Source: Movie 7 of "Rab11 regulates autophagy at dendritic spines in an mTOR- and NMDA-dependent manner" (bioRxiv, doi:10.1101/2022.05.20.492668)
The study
The authors use cultured rat hippocampal neurons (about 3 weeks in vitro) to study Rab11, Atg9A and autophagy at dendritic spines, and how mTOR inhibition and NMDA stimulation affect them.

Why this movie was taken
It belongs to the live autophagy assay. Neurons were co-transfected with EGFP-LC3 (autophagosome marker) and Scarlet-I, a red fluorescent protein that fills the cell and shows its shape. They were pretreated with the mTOR inhibitor INK128 (300 nM, 15 min), given NMDA (50 µM, 3 min; a chemical long-term depression protocol), then returned to medium with INK128. This single panel shows a fragment of one dendrite in the Scarlet-I channel only (magenta); LC3 is not shown here (Movie 6 is the LC3 channel, Movie 8 both). Spinning-disc confocal, maximum projections, one image every 2 min; printed clock 6' to 44', counted from NMDA application. The white arrowhead was added by the authors to mark a site of interest. Scale bar 2.5 µm.

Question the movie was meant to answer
What is the shape of the dendrite and its protrusions, including at the marked site, and does it change over the recording?

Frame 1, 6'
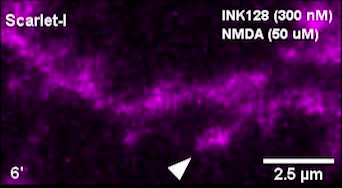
This stretch of dendrite from a mature hippocampal neuron carries dendritic spines, the small actin-supported protrusions that receive most excitatory synapses. Because Scarlet-I fills the cytosol, its brightness roughly follows the local volume of cytoplasm, outlining the shaft and spines but saying nothing about LC3 or autophagosomes. Calcium entering through NMDA receptors during chemical LTD is known to activate phosphatases such as calcineurin, drive AMPA receptor removal and cofilin-dependent actin remodelling, and often shrink spines. INK128 blocks mTOR, lifting its brake on the ULK1 complex and favouring autophagosome formation. The assay asks how the two treatments act together at spines, and this channel supplies the anatomy.

At 6', about 3 min after the NMDA pulse should have ended, the dendrite is continuous, with an uneven shaft and no obvious beading of the kind excitotoxic swelling causes. At the marked site a protrusion ends in a bright, elongated head a little over 1 µm long, joined to the shaft by a much fainter bridge, as expected for a spine with a thin neck holding little cytoplasm. A smaller, dimmer protrusion lies further along the same side. With no pre-NMDA frame, any earlier shrinkage cannot be judged.

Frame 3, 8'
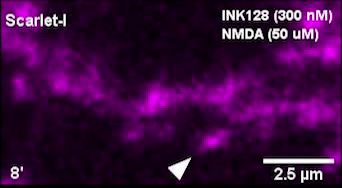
The marked spine keeps its head through these two minutes, with no clear shrinkage or retraction. The head remains about 1 µm long in the same place and looks slightly more compact, but the difference is within the noise of this dim signal. Its bridge to the shaft is fainter; the neck probably lies near the detection limit, so this does not show that it thinned or detached. The smaller protrusion on the same side also persists.

The shaft changes more in appearance: toward the scale-bar end, the broad patch of Scarlet-I along its upper edge fades while a lower strand becomes more continuous. Free cytosolic protein typically evens out over a few micrometres of shaft within seconds, so this patchiness is unlikely to be Scarlet-I collecting locally. Slight movement, focus or noise is the likelier cause, though small changes in dendrite shape remain possible. The dendrite still shows no regular beading, arguing against gross excitotoxic swelling about 5 min after NMDA should have ended.

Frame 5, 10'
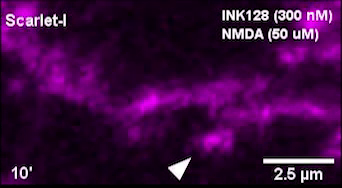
The marked spine still holds its head about 7 min after NMDA should have ended, and shows none of the shrinkage that chemical LTD can cause. Its Scarlet-I outline is blunter and slightly fuller, roughly 1.2 µm long, where at 8' it tapered, and its brightness relative to the shaft is back near the 6' level. Actin turnover is known to reshape spine heads within minutes, so this could be real remodelling, but a small tilt or focus change would look the same. A short stub of shaft now points toward the head across a dim gap, and faint cytoplasm also lies between the head and the lower strand of shaft, so the neck may join at either place.

The smaller protrusion persists, dimmer at its tip. Toward the scale-bar end, the shaft's lower strand is narrower where it had a broad patch, and a faint, thin projection hangs below it. Traces of cytoplasm lay at the same place at 6' and 8', so this is probably an existing spine or filopodium rather than a new one. The shaft remains continuous and without regular beading, so the dendrite still looks structurally intact.

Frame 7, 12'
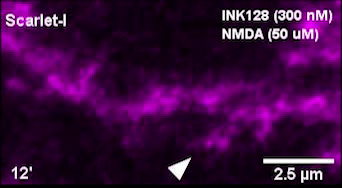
The marked spine now holds less visible cytoplasm. Its head is dimmer and smaller, under 1 µm across, where at 10' it was bright and blunt, and its Scarlet-I signal relative to the shaft is down by about 40%. This could be shrinkage of the kind known from chemical LTD, but in similar cultures most spines that shrink do so within 4 min of NMDA (PMC3989342), before this recording starts, and untreated spines also vary widely in volume over 10 min (PMC4237958). A focus shift or tilt could also dim the head; one image cannot decide. The spine has not detached: a faint oblique bridge now runs from the head to the lower strand of shaft. The stub I took at 10' as a possible neck is gone, so the neck probably joins the shaft here instead.

The faint projection nearby is now thicker and brighter, nearly 1 µm long. Its persistence favours a real protrusion, filopodium or spine, though whether it grew or came into focus is unclear. The smaller protrusion on the marked spine's side has nearly faded into background. The shaft remains continuous, patchy but without regular beading.

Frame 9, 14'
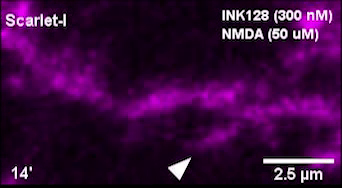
The marked spine persists but has not regained its cytoplasm. It forms an elongated, oblique profile, about 1.5 µm long including what is probably the start of its neck, where at 12' it was a small, dim head with a faint bridge. The outline is longer but dimmer still, so its total Scarlet-I relative to the shaft is unchanged from 12' and remains well below the 6' to 10' images. Early LTD-type shrinkage therefore stays possible, alongside tilt: a head and neck lying more nearly in the image plane would stretch the profile without adding volume. The profile still points toward the lower strand of shaft, supporting a neck that joins there.

The neighbouring projection has dimmed to a broken trace with a dim spot near its former tip. A filopodium could retract this fast, but the signal is no weaker than at 10', which fits a persistent thin process moving through focus. The shaft's lower strand is now more even, its bright patches smoothed out, and the dendrite shows no regular beading about 11 min after NMDA should have ended.

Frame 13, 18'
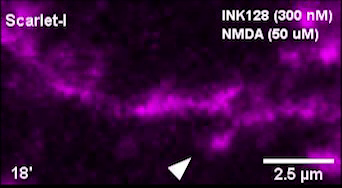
The marked spine keeps its head and its connection to the shaft about 15 min after NMDA should have ended, and its cytoplasm now has a clearer head-and-neck layout. Its long, oblique profile shortens by 16' and by 18' is a compact, bright head about 0.7 µm across, with a tapering bridge to the lower strand of shaft. This is the best-defined view so far of the neck joining there. The head's footprint is smaller but its peak Scarlet-I is stronger, while its total signal rises only slightly, so the cytoplasm has mainly gathered into a rounder shape, through actin remodelling or a change of tilt. It still holds less signal than at 6' and 10', so modest shrinkage is not excluded.

The smaller protrusion on the same side returns as a dim, broad patch at 16' and nearly fades again by 18', so its earlier fading probably reflected focus rather than retraction. The projection further along also remains as a short, faint stub at 16' and a blur at 18'. A bright shaft swelling beside the smaller protrusion at 16' spreads lengthwise by 18' but stays bright. The same stretch was bright at 6' to 10', which suggests a locally thicker shaft or overlying spines rather than new excitotoxic beading.

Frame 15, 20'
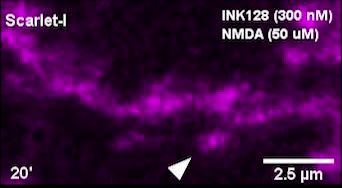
The marked spine still has a distinct head about 17 min after NMDA should have ended, but its neck is much fainter. The head is rounder-edged, as bright at its peak and of similar size, about 0.8 by 0.5 µm at its core, and a dim gap replaces the tapering bridge of 18'. Some cytoplasm can still be detected in the gap, well above the empty background beside it, so a neck that thinned or tilted explains this better than separation. The head also sits roughly 0.2 µm further from the bridge's junction with the shaft, which could reflect actin-driven motility or a swaying neck. Its unchanged signal gives no support for progressive LTD-type shrinkage since 18'.

The smaller protrusion on the same side reappears as a dim, oblique process, strengthening the view that it persisted out of focus. The shaft stays bright beside that protrusion and evens out toward the scale-bar end, while a dim gap divides its middle. The bright stretch has kept its place since 6', so this pattern looks like fixed shaft structure seen through noise and focus changes rather than beading.

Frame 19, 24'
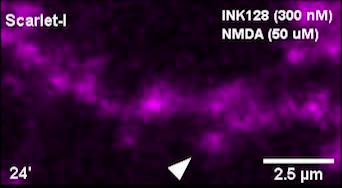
The marked spine keeps its head about 21 min after NMDA should have ended, with no retraction into the shaft. Its head takes an oblique, ragged outline at 22', then a dimmer, more compact one about 0.7 to 0.8 µm across at 24'. This stays within its earlier swings, so it does not establish LTD-type shrinkage. Faint cytoplasm fills part of the gap toward the lower strand of shaft, as expected if the thin neck persists.

The smaller protrusion on the same side now shows a small bright tip in both images, and by 24' a dim stalk reaches toward the shaft. This layout suggests a thin spine, perhaps one that tilted into view.

The shaft is fairly even at 22' but by 24' has two brighter swellings, one near the smaller protrusion and one toward the scale-bar end, with dimmer stretches between. Early beading could look like this, but both places were already brighter than the rest of the shaft at 6' and 8', and this image is softer overall. Fixed thicker stretches or overlying spines, made more prominent by focus, are likelier than new swelling.

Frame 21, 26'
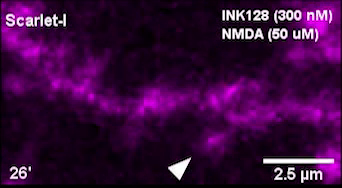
The dendritic shaft does not go on to bead: both swellings seen at 24' are less prominent about 23 min after NMDA should have ended. Toward the scale-bar end, Scarlet-I now forms a fairly even band. The swelling near the smaller protrusion is dimmer and spread along the shaft, but that stretch stays brighter than most of the shaft, as it has since 6'. Excitotoxic beading, driven by sustained ion and water entry, would be expected to sharpen and spread, so the 24' pattern was more likely a fixed uneven shaft exaggerated by focus, which looks crisper here.

The marked spine keeps its head, now a narrow, oblique profile about 0.8 to 1 µm long pointing toward the lower strand of shaft, with faint cytoplasm nearly closing the gap. This again supports a neck joining there. The head looks slimmer than at 24', but it has taken similar oblique shapes before, so LTD-type shrinkage is not established.

The smaller protrusion loses its bright tip, leaving a dim, broad trace below the shaft. Having faded and returned before, it has probably tilted or left focus rather than retracted.

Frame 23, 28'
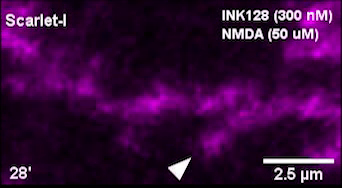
The marked spine regains a fuller head about 25 min after NMDA should have ended, so the slim profile at 26' was not the start of lasting LTD-type shrinkage. Its cytoplasm now forms a broader, blunt head about 0.9 µm across, and a dim but nearly continuous bridge runs from it to the lower strand of shaft. This supports the neck junction inferred earlier and fits a spine that stayed connected by a thin, dim neck. Actin remodelling could widen a head in 2 min, but the whole image is softer here, so blur or tilt may account for part of the gain.

The smaller protrusion again shows a dim, oblique tip separated from the shaft, which favours a persistent thin process over retraction at 26'. The shaft brightens in an oblique patch toward the scale-bar end, at the same place as the 24' swelling, while cytoplasm still fills the stretches beside it. A patch that fades and returns at one spot is probably a locally thicker stretch or an overlying spine passing through focus, not spreading beading.

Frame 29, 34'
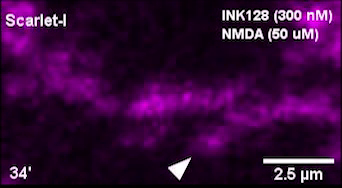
The marked spine stays joined to the dendrite about 31 min after NMDA should have ended, although its head keeps changing outline. At 30' a dim, tapering neck leads from the head toward the lower strand of shaft, in the same place as at 18' and 28', which strengthens the case for that junction. By 32' the head is a flattened profile about 1.2 to 1.3 µm long with a dimmer gap toward the shaft; by 34' it is a small bright core in a dim surround. Faint cytoplasm stays detectable in the gap at all three times, which argues against detachment. Actin-driven reshaping could contribute. The dimmer 34' head falls within earlier swings, so LTD-type shrinkage remains unproven.

The smaller protrusion nearly fades at 32', then returns as dim spots, consistent with a thin process crossing focus. The shaft stays bright beside it throughout, perhaps a locally thicker stretch. The swelling toward the scale-bar end at 32' sits where those of 24' and 28' did and flattens by 34', again unlike lasting beading.

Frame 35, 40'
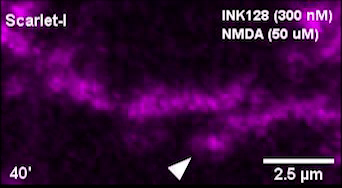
The marked spine survives to about 37 min after NMDA should have ended, and its head has lost no cytoplasm overall since the dim images at 12' to 14'. Its cytoplasm dims to a rounded profile about 0.8 µm across at 36', with only a weak signal in the gap toward the shaft, then flattens to about 1 µm at 38', when a faint oblique bridge again meets the lower strand of shaft. By 40' it has a bright core in a dimmer surround, as at 34' but brighter. This reversal argues against progressive LTD-type shrinkage over this period; actin-driven reshaping, tilt and noise could all contribute.

The smaller protrusion shows a dim stalk at 38' and nearly fades by 40', as before. The shaft's bright stretch beside it at 38' evens out, so beading still does not develop. The two shaft strands look offset at 36' and 40', the upper one angling away at its end. The LC3 channel of the same dendrite traces one continuous shaft that bends here, so the upper strand's outer end is probably a protrusion on the opposite side, not a branch or overlapping neurite.

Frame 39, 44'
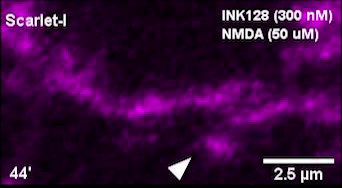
The marked spine is still present about 41 min after NMDA should have ended, so it survives the whole recording without visible retraction. At 42' its cytoplasm spreads into a broader head leaning toward the lower strand of shaft; by 44' it forms a brighter, oblique head about 1 µm long, tilted the other way. Over 38 min its outline has fluctuated without a downward trend: its signal relative to the shaft was about a quarter lower at 12' to 18' than at 6' to 10' and is now back near that early level. This gives no support for sustained LTD-type shrinkage here, though shrinkage before 6' remains untested. The neck is dim at 44', but some cytoplasm still lies between head and shaft.

The smaller protrusion shows a dim patch at 42' and only faint specks at 44', so its final state is unclear. The shaft brightens beside it but does not bead. The two strands stay separated by a dim gap, no clearer than at 6'; this fits the single bending shaft with a protrusion on its opposite side.

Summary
A dendritic spine is a small compartment shaped by actin and joined to the shaft by a narrow neck. NMDA-receptor calcium entry is known to trigger calcineurin-dependent spine shrinkage, mostly within the first minutes (PMC3989342), while INK128 blocks mTOR and favours autophagosome formation. Neither pathway is visible here: Scarlet-I reports only where cytoplasm lies.

The marked spine kept its head from 6' to 44', about 3 to 41 min after NMDA should have ended. Its signal relative to the shaft was about a quarter lower at 12' to 18' than at 6' to 10', fluctuated, and was near its early level at 40' to 44'. The head was elongated at 6', small and dim at 12', rounded at 20', fuller at 28' and oblique at 44'. Its neck to the lower strand of shaft was best outlined at 18' and dim at 8', 36' and 44', but some cytoplasm stayed detectable between head and shaft throughout. The smaller protrusion repeatedly faded and returned until 42', leaving faint specks at 44'. The shaft stretch beside it was brighter than most of the shaft in nearly every image, and a spot toward the scale-bar end brightened at 24', 28' and 32'; these fixed places varied but did not multiply, so no beading developed.

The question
The movie answers this partly. It shows an irregular but continuous dendrite bearing a spine-like protrusion at the marked site, with a head about 1 µm long and a thin neck (6', 18', 30'), plus a smaller protrusion on the same side. The marked spine persists to 44', and its changing outline shows no sustained shrinkage or retraction (6', 12', 28', 44'). The dendrite keeps its overall course without beading; its two apparent strands are one bending shaft in the companion LC3 channel, with a protrusion on the opposite side. Fine changes cannot be settled, because actin remodelling, tilt, focus and noise look alike in this dim signal. With no pre-NMDA image or untreated control, the movie cannot show whether the drugs altered shape before 6', or prevented a change.

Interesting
1. The marked head changes outline every few minutes but shows no net trend. Untreated spines in culture also vary widely in volume over 10 min (PMC4237958), so this may be ordinary motility rather than a drug effect. Confidence is low to moderate, since tilt and noise could contribute. Faster volumetric super-resolution imaging, with a membrane marker and actin-stabilising jasplakinolide, would test this.

2. A projection beneath the shaft is faint at 6' to 10', nearly 1 µm long at 12', and persists as weaker traces at 14' to 18'. Its earlier and later traces favour a thin protrusion moving through focus over a new, short-lived filopodium, with moderate confidence. Full z-stacks every 10–20 s with an F-actin label would separate growth from focus.

3. In the companion LC3 movies, an EGFP-LC3 punctum becomes visible at the marked head by about 18' to 22' and brightens to 44', while this channel shows no net loss of the head. An autophagic structure can thus appear at a spine that keeps its size. In related work from the same laboratory, spines where LC3 vesicles emerged changed less over time (PMC11864627). Confidence in coexistence is high, but protection by autophagy is only a guess from one spine. Following many spines from before NMDA, with autophagy blocked locally, would test it.

